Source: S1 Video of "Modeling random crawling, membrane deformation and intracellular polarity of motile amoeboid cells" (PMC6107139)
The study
The authors build a mathematical model of amoeboid motility and compare its simulations with recordings of living Dictyostelium discoideum cells, asking how motile behaviour varies from cell to cell in an otherwise uniform population.

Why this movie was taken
It is one of four example recordings of living cells, chosen to represent different average speeds; it is an experiment, not a simulation. The cell is an axenically grown Ax-2 cell, starved in phosphate buffer for about 5 h and then filmed on a glass-bottom dish at 20°C with no applied chemoattractant gradient. It expresses Lifeact-mRFP, which labels filamentous actin (red, brighter where there is more). Laser scanning confocal, 63x or 40x oil objective, single panel, no clock or scale bar. Images were recorded at one per second; the file has 1000 frames but only about 500 distinct ones, so frames seem to be repeated, probably about 500 s in all (inferred, not stated).

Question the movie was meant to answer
How do the cell's position, its outline and the distribution of filamentous actin change over time, and how are they related?

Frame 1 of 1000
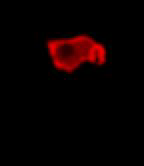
This starved Dictyostelium cell crawls by continually rebuilding its cortex, the thin actin network beneath the plasma membrane. In work on this species, Ras and PI3K activity switches on patches of the membrane, where Rac drives the Arp2/3 complex to grow branched actin that pushes out pseudopods; myosin II contracts the rear and flanks, and weak adhesions give traction. With no imposed chemoattractant gradient, these patches arise spontaneously, so the movie tests how internal polarity, outline and displacement are linked. Lifeact-mRFP reports where filaments are, but not whether they are pushing or contracting.

At the start the cell is elongated and irregular, with filamentous actin concentrated around most of its edge and sparse in the interior. The darkest, rounded region inside the broader end is probably the nucleus or a large vacuole that excludes the probe. Actin is strongest at two opposite ends: along the blunt edge of the broad end, and in an arch around a dark cleft at the narrower end. That arch could be a curling pseudopod or a macropinocytic cup, which axenic strains form readily. A small point also projects from the broad end's margin. Actin is therefore enriched at several competing sites, and one still image cannot show which leads.

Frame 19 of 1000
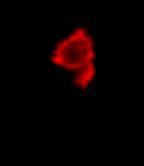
Over roughly nine seconds (if frames are repeated), the cell gives up one actin-rich end and raises new protrusions elsewhere. The arched end closes into a dense knot, thins to a tapered spike and withdraws to a stub as the body rounds. No internal vesicle is evident, so a collapsing projection now seems likelier than a macropinocytic cup. Myosin II contraction and loss of local actin assembly could both drive this; Lifeact cannot separate them.

Before the stub is fully absorbed, faint Lifeact patches appear outside the outline, then fill in as a broad actin-rich lobe beside the body. Starting apparently detached, the lobe probably extended above or below the confocal section before entering it, so its apparent speed may overstate its growth. Actin also gathers in points on two other sides, while the blunt edge's continuous band breaks up. The body barely moves, which suggests that these competing protrusions have not yet become one stable front.

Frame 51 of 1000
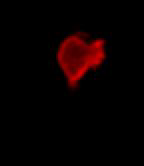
The cell redirects its protrusive activity over about 16 s: the earlier lobe gives way to a new pseudopod that starts on its flank. First the lobe joins the body through a dim, actin-poor core with a bright rim, which confirms that it belongs to this cell, while the two competing points smooth into the cortex. Actin then gathers on the lobe's outer side and drives out a narrow projection, which shortens slightly before a much broader actin-rich lobe appears there and farther up the flank. Faint signal beside the flank just beforehand suggests that part of this lobe entered the focal plane from above or below.

As it broadens, the older lobe tapers to a stub. In other Dictyostelium work, new pseudopods often split from existing ones; competition for shared activators or rising cortical tension could explain the switch, but Lifeact cannot tell which. The body's far edge has hardly moved, so actin polarity and outline are changing ahead of any clear displacement.

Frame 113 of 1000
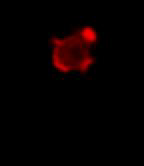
The cell briefly commits to one front, then loses it and reverses polarity, over about 31 s. The flank pseudopod fills with dense actin and pushes outward as the older stub shrinks. Actin then spreads into a jagged band along that whole side, the opposite cortex dims and the far edge is drawn forward. The body's centre is furthest forward about 8 s into the interval, whereas the actin asymmetry toward this front peaks about 2 s later and stays high while the front is already retracting. Movement therefore did not wait for a fully polarised cortex, and dense actin outlasted the advance.

The front soon retracts and its band thins, with actin gathering at a neighbouring corner. A new actin-rich band forms on the former rear and that edge advances, undoing the earlier movement. Probably the activated Ras/PI3K patch decayed or became refractory, freeing another region to fire; neither is imaged here.

The new front does not dominate for long: its arc persists while a faint extension on the old front side gives way to a compact, intensely actin-rich knob, with smaller patches elsewhere. The knob could be growing or collapsing. Such unstable fronts would keep net displacement small despite vigorous protrusion.

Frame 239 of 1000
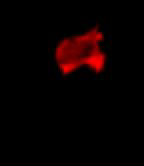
The cell keeps cycling between polarised and unpolarised states over about 63 s, swinging one way and then back, so that it ends only slightly displaced. The dense knob ends up inside a dim outline that bulges past it, then disappears, so it was more likely being absorbed or dismantled than growing. Actin then forms a broad front on the opposite side, which breaks into several points as new patches spread around the base and far flank. The body's centre shifts about a quarter of a rounded-cell diameter toward that broad front.

Actin next lines nearly the whole edge of a many-cornered cell; most projections then withdraw, leaving a rounded cell with an almost even cortex and one stub. Probably no activated patch could suppress its rivals, and cortical tension restored the round shape.

Polarity soon returns: the cell stretches, with two dense lobes flanking a concave edge and thinner projections beyond. The concavity may be cortex under tension between two anchored lobes, though adhesion is not imaged. As the lobed side advances, the trailing edge follows by almost half as much. Over the last 23 s or so the centre moves back by about a third of a diameter, so this return is displacement as well as deformation.

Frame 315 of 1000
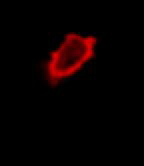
The cell trades a front on one side for a two-ended axis, pulling actin toward opposite poles over about 38 s (if frames are repeated). The paired lobes collapse first: the concave edge rounds out, leaving one dense knob and an arc with a spike. Actin then concentrates in a jagged cluster at one pole and a crescent at the other, while the flanks between them dim, so two fronts coexist rather than one winning.

Both weaken as actin spreads around the cortex. The jagged cluster curls inward into an actin-rich hook around a darker pocket for about 8 s, then opens back into the rim without leaving a sealed vesicle; a folding projection or an aborted macropinocytic cup could look like this. Two fingers emerge from the crescent but shrink within seconds, and the cell rounds again with a nearly even rim. Actin returns to the former crescent's side, and the cell lengthens and narrows along that axis, extending a faint projection there. The opposite end keeps a small knob and barely follows in this last phase. Even so, the earlier withdrawal of the lobed side and the new extension together shift the body's centre by about a quarter of a rounded-cell diameter. The renewed activity near the earlier crescent could reflect residual polarity, perhaps persistent signalling or adhesion, but could also be chance.

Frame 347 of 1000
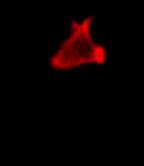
The cell abandons the end it was stretching toward and builds its front at the opposite pole, over about 16 s (if frames are repeated). The faint projection becomes a thin finger and then withdraws, while actin thickens around the knobbed end into a broad band. The band then resolves into two dense lobes with dimmer cortex between them, as if one activated region had split.

One lobe lengthens from a low bump to a tall process in about 5 s and forks at its tip. As it extends, its base loses actin density and the body tapers into it, so cytoplasm is probably following the actin-rich tip. The second lobe dims, then condenses again into a compact block, so it has not been suppressed. The old end keeps an actin-rich cap and draws in only slightly, leaving the cell stretched into a triangle.

The knob was therefore not simply a passive rear, and the residual polarity suggested earlier did not last.

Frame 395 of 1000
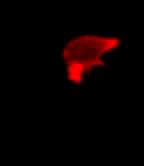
The cell drops its fast, forked lobe and polarises along a new axis for several seconds before a rival front opens on its flank, all within about 24 s (if frames are repeated). The fork withdraws first and the body rounds, so any cytoplasm that followed it came back. Actin then forms an arc over the region between the two former lobes, densest at the compact one, and sends out several thin projections.

These projections shorten as actin condenses into a single cap, leaving a smooth, elongated cell with a dimmer, rounded rear. Probably one activated patch briefly outcompeted its neighbours. The old end draws in mainly during the rounding and then barely moves while the front advances, so the later change is again mostly stretching.

The cap tapers to a point, then shortens but stays actin-rich. Meanwhile faint patches along one flank give way to a dense pseudopod near the rear, perhaps partly entering from another focal plane. A weakening front may have released this region from inhibition, but Lifeact cannot show that.

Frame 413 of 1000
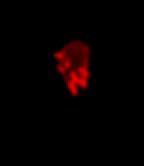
The flank pseudopod wins over the old front, and the cell swings onto a new axis over about 9 s (if frames are repeated). The pseudopod does most of its lengthening in the first three seconds or so and splits into two prongs; its tips then advance little. Meanwhile the old cap shortens and dims, briefly trailing a thin strand, until its corner merges into a smooth, actin-poor edge. The small point between the two fronts also flattens into the cortex. The rounded end opposite the prongs draws in modestly, so this switch brings some body movement, though much of the change is still reshaping.

Actin clears from the pseudopod's base but leaves a compact spot inside the outline that lasts several seconds. It could be an actin focus at the substrate or actin on an endocytic vesicle; one confocal section cannot distinguish them.

In the last second or two, two short projections appear on the flank opposite the retracted cap, so the winning front has not suppressed new rivals.

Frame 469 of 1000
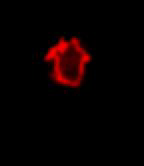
The cell loses its pronged front and passes through a nearly unpolarised state before activity builds again on its former rear, over about 28 s (if frames are repeated). The flank projections first merge into an actin band that spreads onto the rounded rear, while the prongs still stand. The prongs then collapse into a broad basal band, and within about 14 s actin lines almost the whole edge of a smooth oval cell. This supports the idea that the winning front had not suppressed its rivals.

Small spikes next appear at separate sites: one near the old front shortens, then others arise on both flanks and at the former rear. No single patch is probably strong enough yet to inhibit the rest. By the end, actin is densest along one shoulder of that former rear, suggesting a returning bias. The old front has drawn in much more than the opposite end has advanced, so the cell has mostly rounded up rather than travelled.

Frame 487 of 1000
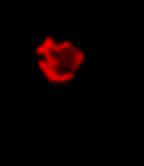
The cell breaks its near-symmetry and builds a broad new front on the flank beside the actin-rich shoulder, over about 9 s (if frames are repeated). A dim extension with a partial actin rim first bulges past the cortex there, and the old cortical band persists behind it. The rim then thickens and the space inside partly fills with actin. This could be a bleb rebuilding its cortex, a pseudopod entering the focal plane, or a curling macropinocytic cup. Within the last three seconds or so, a cleft separates a forked lobe from a lower arm, so no sealed vesicle is evident.

On the opposite flank, two small spikes merge into one point, which retracts to a blunt cap as the nearby cortex dims and draws in. The dark interior shifts toward the new front too, so reshaping now brings modest body displacement, unlike the earlier stretching. The shoulder's bias probably helped set this direction, but the split front may still be unstable.

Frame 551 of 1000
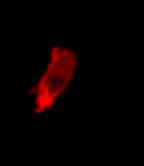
The cell resolves its split front into one leading pseudopod, and polarises along a new axis over about 32 s (if frames are repeated). The front first spreads into a jagged actin band along the whole flank, opposite a dim, smooth, rounded rear. Within about 10 s its middle clears. A curved arm briefly overhangs the gap like a cup, but leaves no visible vesicle, and a thin finger extends and shrinks at the end away from the former shoulder.

Two lobes then flank a concave, actin-poor edge, as they did much earlier, but this time one wins, and it is not the one first favoured. The lobe on the former shoulder's side is at first the denser, yet within about 4 s it dims and then shrinks to an actin-rich corner. The lobe at the other end, near the former pronged front, gains actin and lengthens. Initial actin density therefore did not decide the winner; the denser patch may have decayed or become refractory, or tension through the cortex may have favoured the other, but Lifeact cannot tell which.

The winner packs with actin and keeps advancing as the body narrows. The opposite end draws in mainly before and as the losing lobe dims, then barely moves, so later progress is mostly stretching. Overall the body's centre travels about 0.4 of a rounded-cell diameter. A faint side projection near the new tip may be a fresh rival.

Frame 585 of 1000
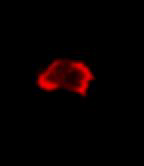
The cell splits its activity between two opposing fronts and turns its long axis roughly sideways, over about 17 s (if frames are repeated). Within three seconds the leading pseudopod collapses to a knob while the faint side projection fills with actin, supporting its reading as a fresh rival. A faint strand on the opposite flank precedes several short projections around the old leading end.

Actin then condenses into two dense lobes on opposite flanks as the projections between them disappear and the rear dims. Probably two activated patches outcompeted the weaker ones without suppressing each other. Each lobe opens into a curved band or plate as its inner side clears of actin, perhaps as filaments disassemble behind an advancing edge.

The old rear pulls in most clearly in the last few seconds, by contraction or by tension between the fronts. The dark interior region shifts toward the broader, jagged front, hinting at a bias, but both remain active, so the cell mainly widens and net travel is limited.

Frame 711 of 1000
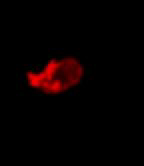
The cell loses both opposing fronts, then fires a series of short-lived ones before repolarising onto one side, over about 63 s (if frames are repeated). The fronts first sharpen into points, then collapse together, leaving a compact, roughly triangular cell with actin around most of its edge. The broader front's apparent bias therefore did not last.

A forked projection next appears at one end and a small stub at the other. The fork condenses to a knob while an actin-dense fan spreads near the stub's end, so the weaker site overtakes the stronger. The fan shrinks in turn to an angled band on a rounded body, with a faint remnant beyond.

Within roughly the last 10 s, a dense, branching front grows out beyond the far end of that band, about a third of the way round the cortex from where the fan stood, facing a dim, smooth rear. A faint detached patch seen on that general side earlier may have been an out-of-plane precursor. Activity may have spread sideways along the band, or local activation may have spent itself and freed other membrane to fire. Both ends have now shifted toward the new front relative to the start of this interval, a modest net movement.

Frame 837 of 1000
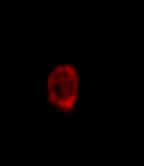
The cell drops its branched front within about 10 s, then favours one end long enough to move, over about 63 s (if frames are repeated). The collapsing front does not simply fade in place: its actin-rich zone moves along one flank to the former rear, about halfway round the cortex in some 14 s, as actin comes to line most of the edge. A travelling wave of activation or neighbouring patches firing in turn could both produce this. Actin then condenses into a wedge at the end roughly perpendicular to the old axis.

For about 40 s this end stays actin-rich or repeatedly reactivates: the wedge splits into two prongs around a notch, becomes a broad jagged band, then narrows to a tapered stub. Rivals meanwhile come and go, including a thin projection near the opposite end, a flank band and a knob, but none takes over. Local memory, such as persistent signalling or adhesion, could explain the bias, but so could chance.

The favoured end advances in steps and the opposite end draws in later, a real displacement of about a third of a rounded-cell diameter. Finally the cell rounds into a smooth oval, keeping a weaker actin cap there, so polarity fades without disappearing.

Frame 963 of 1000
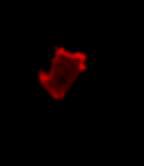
The cell loses its favoured front and crawls back the way it came, in two steps over about 63 s (if frames are repeated). The weak cap first revives as a flat, dense band, showing that some bias remained, while a knob forms on the opposite shoulder and collapses. That revived edge draws in even so, and the former rear then pushes out quickly as a projection with a thin actin rim. By about 14 s these changes have carried the body's centre through roughly 60% of the return. Actin has meanwhile shifted to the flanks and several thin points. These collapse into an oval with actin all round, so any local memory did not outlast this competition.

A remaining flank knob then appears to seed a broad band as the cell elongates, with an actin crescent at the opposite end. For over half the interval the centre barely moves: the cell mostly stretches. Activity moves along from that band to the neighbouring pole, building a dense cap while the old site shrinks to a small knob. The cap finally thins and spreads along a cornered edge, perhaps as older filaments disassemble.

The former front draws in sharply in the last 5 s or so, after the new end has advanced. That rear retraction, perhaps by myosin II, completes a displacement of about a third of a rounded-cell diameter. A side projection near the rear remains a rival.

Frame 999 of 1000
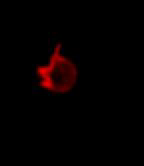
The cell drops its cornered cap and repolarises onto the flank that carried the rival, over about 18 s (if frames are repeated). A dense lobe first grows from one corner of the cap while the former rear dims and pulls in. The lobe then flattens, and its actin-rich zone moves around the cortex toward the old rear, through about 100 degrees in some 10 s, before fading. As in the half-turn seen earlier, this could be a travelling wave of activation or successive firing of neighbouring patches.

The side projection thins to a faint strand, so that rival itself fails, but a band forms along the adjoining flank. For several seconds both sites coexist; once the moving zone weakens, the flank band thickens into two dense lobes, with a thin finger beyond. Opposite it, the edge becomes smooth and actin-poor. In the last 6 s or so the lobes advance as this rear and the dark interior region shift after them, so this is modest displacement. Here the flank's actin band appears several seconds before the body moves toward it, unlike the earlier front whose actin asymmetry peaked after its advance. The movie ends with the front already split, and earlier split fronts were short-lived.

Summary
Over about 500 s (inferred from repeated frames), this starved cell kept building and dismantling actin-rich fronts, without an applied gradient to stabilise any one. Actin gathered at one or more cortical sites, protrusions grew there, and the opposite edge sometimes drew in. In other Dictyostelium work, Ras/PI3K, Rac and Arp2/3 drive such fronts while myosin II contracts the rear; none was imaged here.

From 0 to 120 s, fronts switched sides, the cell intermittently rounded and the body swung to and fro. From 120 to 206 s, it stretched between opposing ends, then swung onto a flank pseudopod. It was nearly unpolarised by about 220-230 s, built a front that split and resolved by 275 s, and had two opposing fronts at 292 s. The longest run, about 190-280 s, carried the body's centre just over one rounded-cell diameter through several successive fronts. Short-lived fronts followed until about 355 s. One end was then favoured for about 40 s and gave a third of a diameter of displacement, reversed by about as much by 481 s. The movie ends with another split front. Net travel was about two-thirds of a rounded-cell diameter, a tenth of the path covered.

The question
The movie answers this partly. Actin distribution and outline change within seconds, while position changes more slowly and often reverses. Dense actin usually marks protruding lobes, and smooth, rounded edges are often actin-poor, as in frames 413 and 999, but a rounded cell can also have actin all round (frames 217 and 441). Across the movie, a stretch of edge advances fastest about 2-4 s before actin there is densest, and tends to retract in the seconds after; the correlation is weak but well above chance. The body's centre likewise moves toward a side some 6-8 s before actin there is strongest. Dense actin therefore often marks a protrusion near the end of its advance, though sometimes a band forms first (frames 979-999). Dim protrusions entering the confocal section could exaggerate the lag. Displacement comes when protrusion on one side is matched by withdrawal of the other, in either order, and successive fronts need not be the same one (frames 385-561). One cell, one confocal section and no signalling reporter leave the causes of these links open.

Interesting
1. Front memory: one end stayed active or reactivated for about 40 s (frames 747-831), and a weak cap later revived. Yet the direction of actin asymmetry is nearly uncorrelated after about 10 s over the whole movie, and this episode is no stronger than expected from randomly ordered fronts. Confidence: low. Test: compare reactivation positions with randomised ones across many cells, imaging a Ras or PIP3 reporter and adhesion alongside Lifeact.

2. Moving actin zones: an actin-rich zone moved about halfway round the cortex in some 14 s (frames 711-739), and another moved about 100 degrees in some 10 s (frames 967-987). Starved cells are known to show rotating shape patterns (PMC2581918), and Ras waves travel along the membrane even with actin assembly blocked by latrunculin, in caffeine (PMC10933043). Here it could be such a wave or successive firing of neighbours. Confidence: high for the movement, low for the cause. Test: make cortical kymographs from fast volumetric imaging, with a Ras reporter and actin inhibition.

3. Actin-poor bulge: around frames 469-487, a dim extension passed the old cortical band before acquiring a thicker rim. It could be a bleb, a macropinocytic cup or out-of-plane entry. Confidence: low. Test: image a membrane marker with actin in three dimensions, add fluid-phase dextran, and reduce myosin II activity.

